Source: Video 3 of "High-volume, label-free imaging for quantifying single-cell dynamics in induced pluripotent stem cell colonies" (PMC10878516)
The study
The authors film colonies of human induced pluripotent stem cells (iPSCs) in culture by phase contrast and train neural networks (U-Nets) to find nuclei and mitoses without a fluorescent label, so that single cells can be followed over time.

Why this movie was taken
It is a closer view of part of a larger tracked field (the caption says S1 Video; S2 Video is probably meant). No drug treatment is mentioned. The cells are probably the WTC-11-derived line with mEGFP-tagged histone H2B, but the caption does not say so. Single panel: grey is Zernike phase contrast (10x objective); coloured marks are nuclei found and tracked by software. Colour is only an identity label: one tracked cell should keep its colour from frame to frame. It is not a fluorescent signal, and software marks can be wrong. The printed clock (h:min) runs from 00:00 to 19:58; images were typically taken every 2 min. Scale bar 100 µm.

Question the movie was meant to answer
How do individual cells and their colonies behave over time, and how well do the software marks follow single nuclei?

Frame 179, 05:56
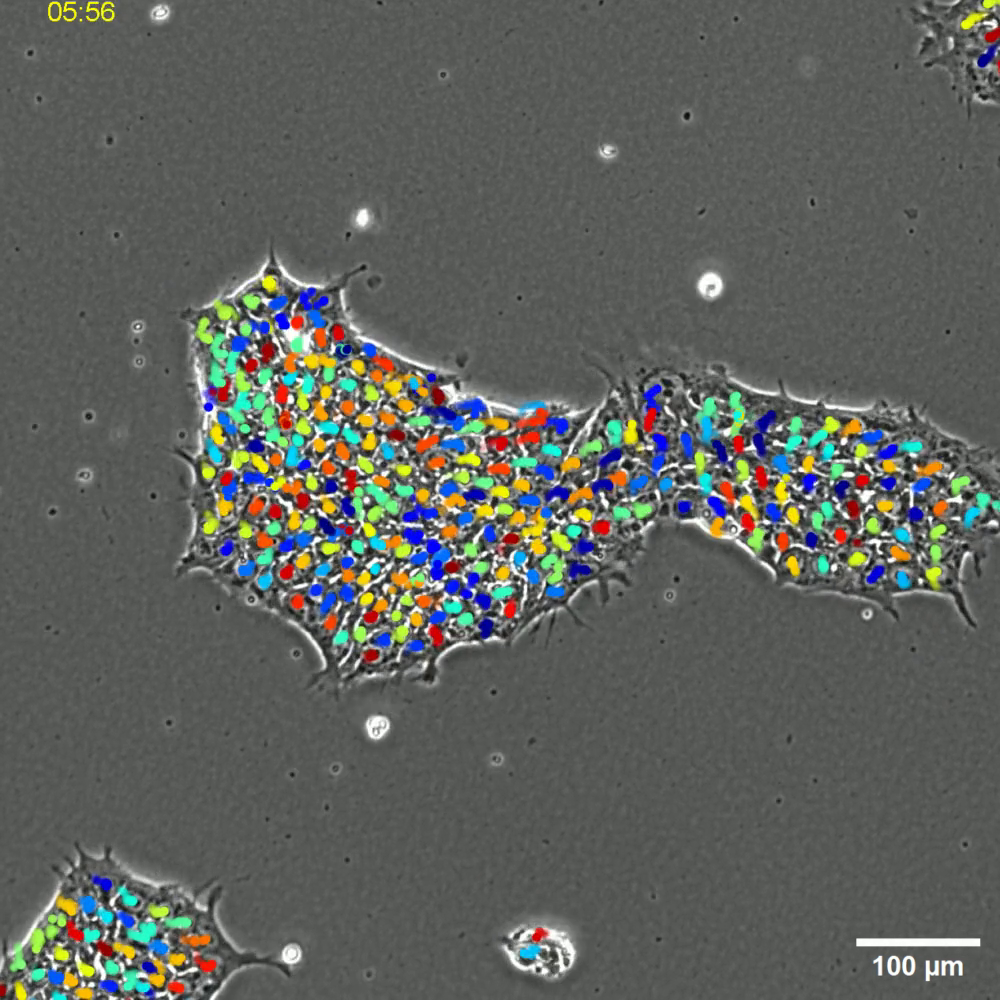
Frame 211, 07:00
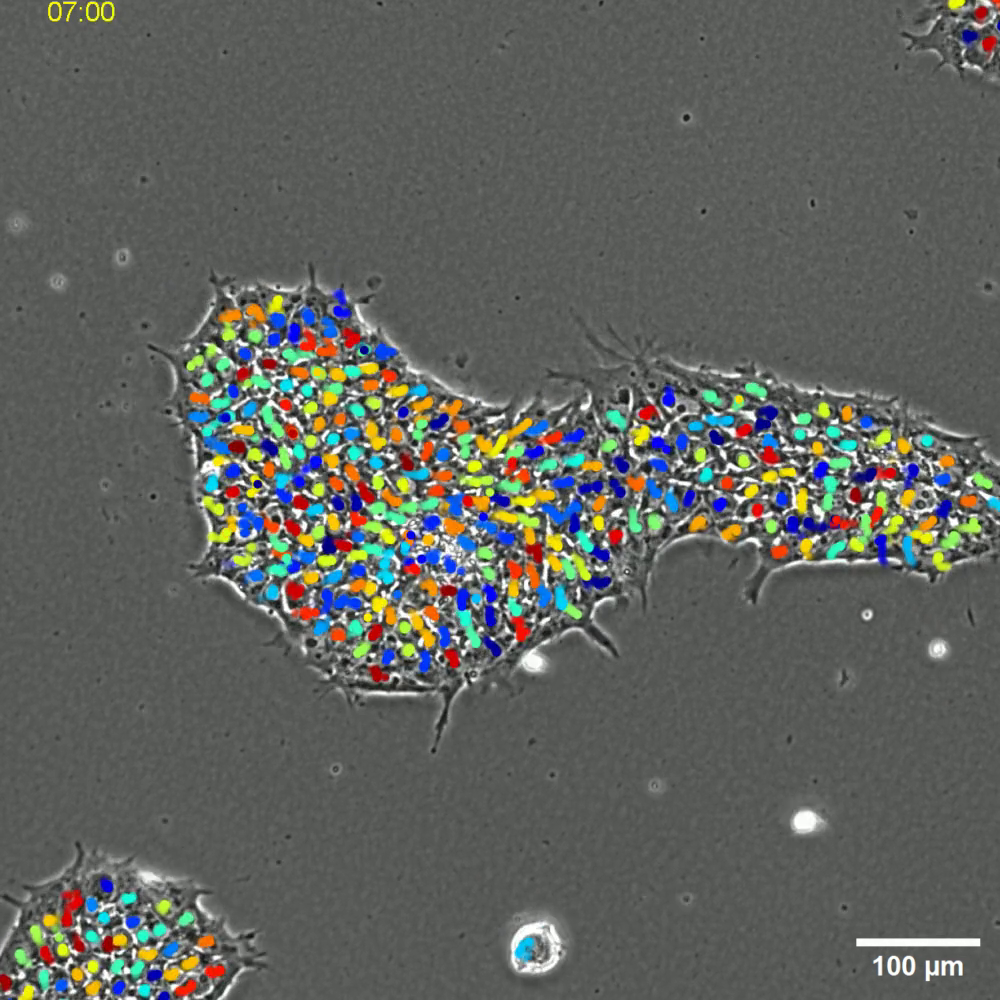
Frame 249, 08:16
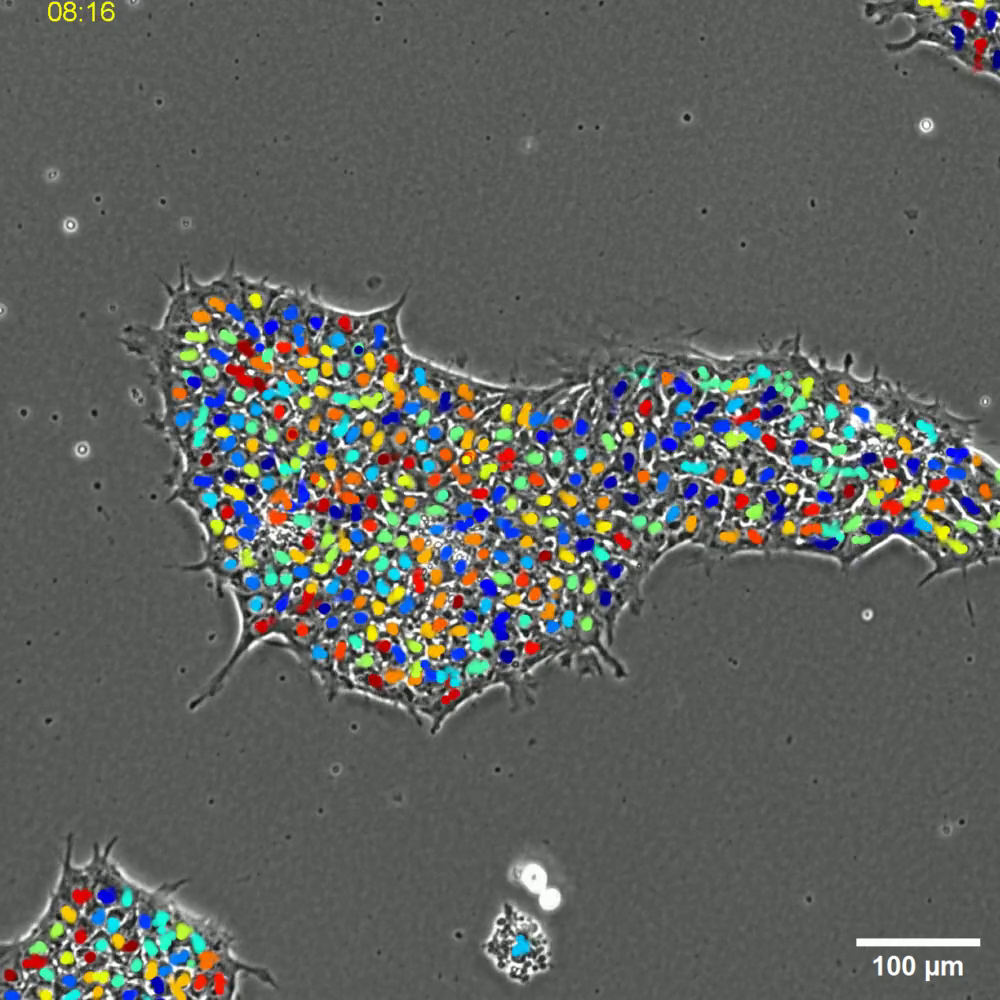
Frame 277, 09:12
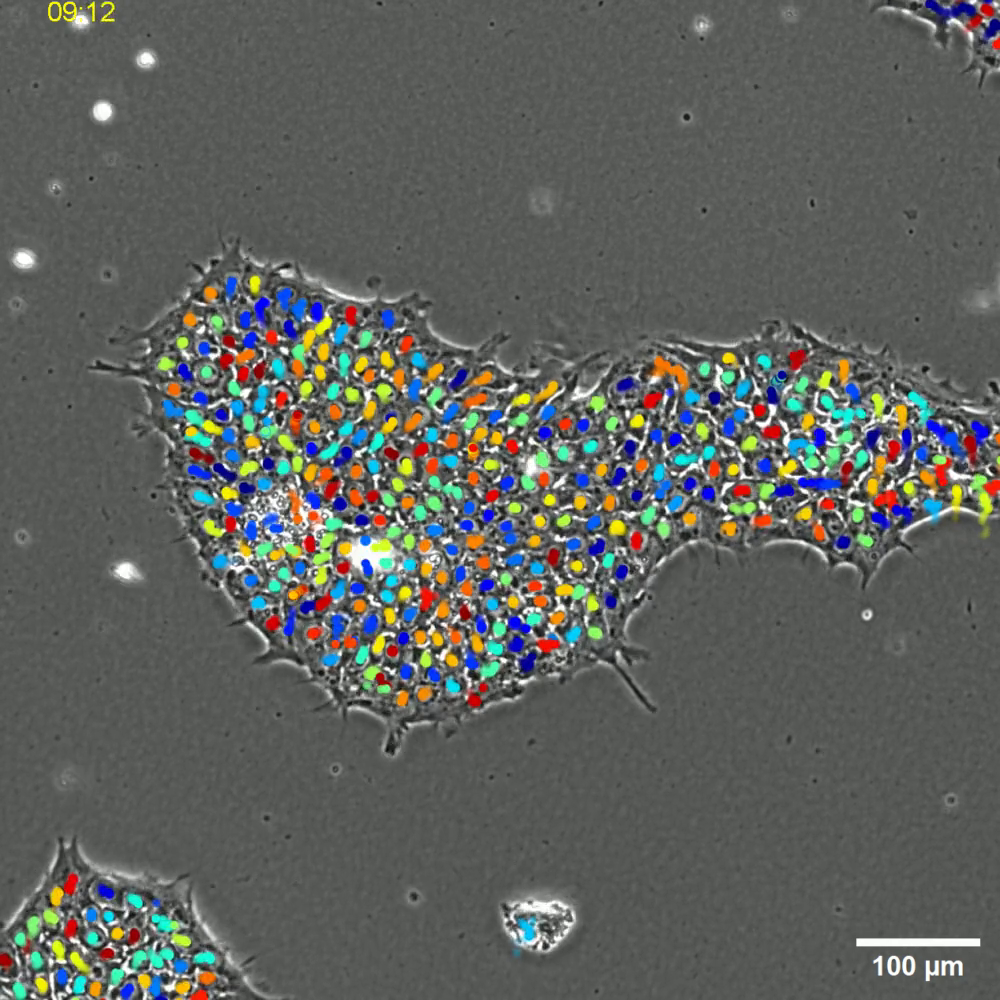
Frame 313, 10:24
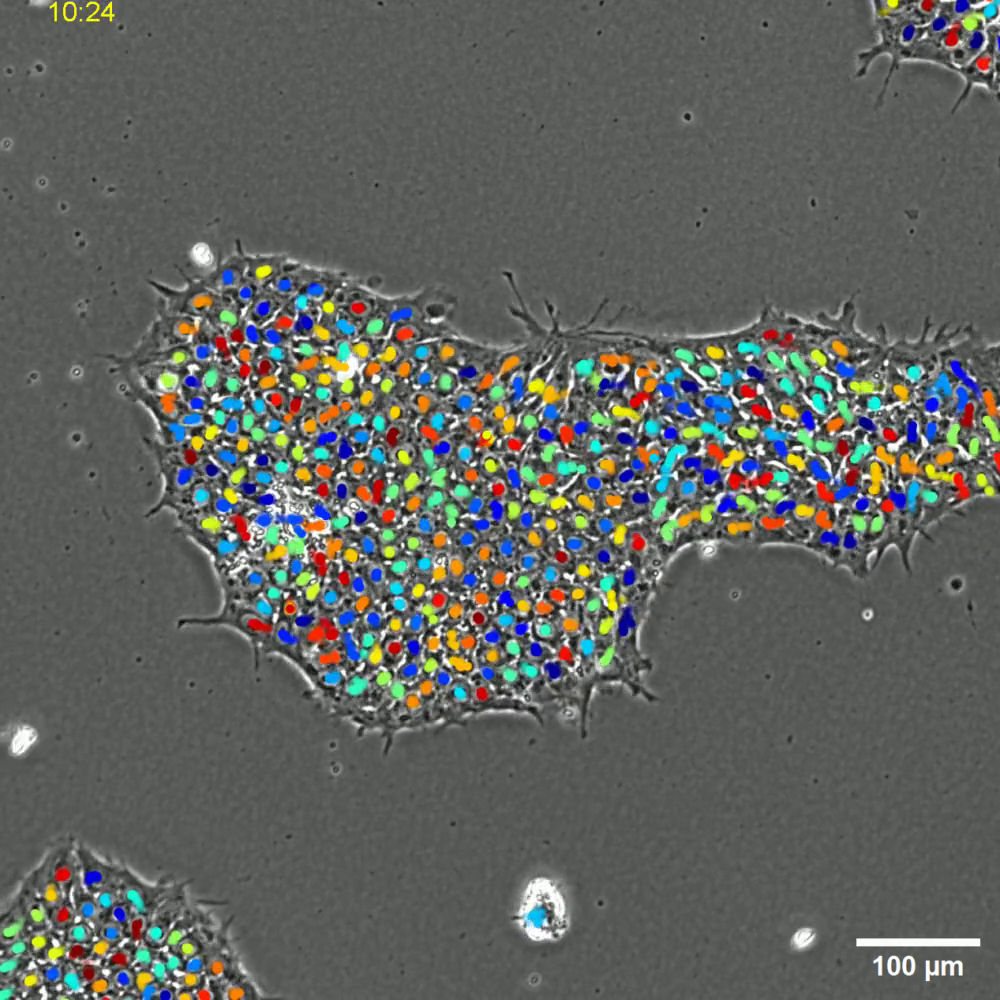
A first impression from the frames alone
Tracking marks cluster and fragment before a granular patch becomes visible. Seen: at several separate sites the tidy one-dot-per-nucleus pattern breaks into a tight cluster of same-identity or elongated marks before bright granules are obvious. The clearest cases are the upper-centre cluster at frames 411-428, with granules at 445, and a mid-colony cluster at 547-564, with granules by 581. Note 12 recorded one case; the contact sheets suggest it recurs. Inference: the network may be detecting early nuclear fragmentation, displaced nuclei or overlapping cells, so its errors could be an early, label-free sign of death or extrusion. Inherited daughter identity or chance clustering could look similar.

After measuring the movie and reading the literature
Clustered tracking marks are one jumping track's trail
In a stem-cell colony movie, one tight cluster of same-coloured marks proved to be the fading trail of a single jumping tracking label; it came about 40 minutes before granular debris, but this clear lead was seen at only 1 of 5 patches and most such clusters led to no patch.

Tests that could not be run come first: no fluorescence is supplied for this field and the marks hide the phase beneath them, so whether a jumping label means a fragmenting nucleus or a dying cell is untested. The full-field test in S2 was not made, for lack of resolution.

A clear lead of cluster over granules was seen at 1 of 5 patch sites. At the upper-centre site, one yellow label more than doubles its painted area in frames 404-412 by adding one or two discs at a time, and painted pixels fade over 17-25 frames. The cluster is thus the recent path of one label, not a nucleus in pieces. Granules and fine texture rise only at about frame 424, some 40 minutes later. A dark, bright-rimmed body lies beside that cell at 392-404; its nature is unknown.

At left-upper, phase texture is already rising as the label jumps. At left, the cluster begins after granularity onset. At mid-colony, granules precede the named cluster. At central-lower the named frames follow onset, although earlier jumping there (frames 160-168) could be a lead. Unlinked S1 masks break up with or after granules at 2 of 2 sites.

Asking forward, 3 of 15 strict clusters on quiet ground were followed by a patch within two hours (3.3% at random, p=0.012), one of them starting after faint granules; 4 of 52 with a looser definition (p=0.09); 1 of 64 by jump rate. Against my reading, the strict enrichment is nominally significant, and the five pre-onset jump tests (p 0.02 to 0.44) all lean the same way, combining by hand to about 0.015. A weak association is likely, but not a usable warning: 12 of 15 clusters led nowhere.

Patches look like debris or vesicles of dying cells, by inference: in S5 Video they occur at 0x light and end heavier at 1.4x and above, in one colony per dose, and the authors take debris as evidence of death. The paper already says that death and debris disturb tracking, and a reviewer asked whether drop-out could report apoptosis; the authors had not directly quantified death. Networks trained on apoptotic bodies already time apoptosis to about five minutes elsewhere.

About 75% likely: unstable tracks are common where nuclei are hard to read, drawn as clusters by the overlay, and only sometimes beside a future patch. Unmarked phase with H2B at these sites would decide.

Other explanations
1. Early label-free sign of cell death. For: one 40-min lead; the weak enrichments above. Against: low precision (3 of 15, 4 of 52, 1 of 64); H2B fluorescence and raw phase under the marks not available, so death or nuclear fragmentation is untested. About 25% for a small real effect, under 5% for a useful predictor.
2. A rounded or dying body lands on or wedges into a neighbour, confuses the network, then breaks into granules. For: dark body at 392-404. Against: 1 case; may be a mitotic or crossing cell; its fate is hidden by marks. About 20%; overlaps with the others.
3. Daughters inheriting one colour. Against, for the yellow case: discs accrete one or two per frame and fade. Under 5% there; not tested for other clusters.
4. Chance like-coloured neighbours. Excluded for yellow by accretion; not excluded for the blue and orange groups at 179-206, nor for many detector hits.

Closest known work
Nearest opened: PMC10878516 (source): death and debris already given as causes of tracking error, and drop-out raised as a death readout by a reviewer; what is left as new is only the timing of label jumping against granules, clear in 1 of 5 patches. PMC10563152 (opened, passages): trained network times apoptosis onset from apoptotic bodies to about one 5-min frame in nanowells; it does not use tracking errors. Abstracts only: PMC11205186 (D-MAINS, phase-based death classes), PMC4743914 (StemCellQC, dying hESC colonies), PMC6695441 and PMC8085119 (clearance of dead cells by neighbours, for rival 2).

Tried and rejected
Simultaneous nuclear fragments as the meaning of the yellow cluster: rejected, since the discs accumulate and fade. Jump rate as predictor: 1 of 64, a crude measure that also rises with debris and fast movement. Seven patch detections reduce to five sites: (291,516) from 301 is a continuation at an already granular site (onset 232; p=0 there is not a lead) and (421,368) from 500 adjoins the upper-centre patch (onset 426). The strict cluster detector finds the yellow case and misses the orange one. S1 registration failed at first, then fitted at scale 1.0 with shift (-9,-17). One script crashed, rerun. Not run: full-field S2 test; H2B at the sites (not supplied); a test of whether patches truly are dead cells.

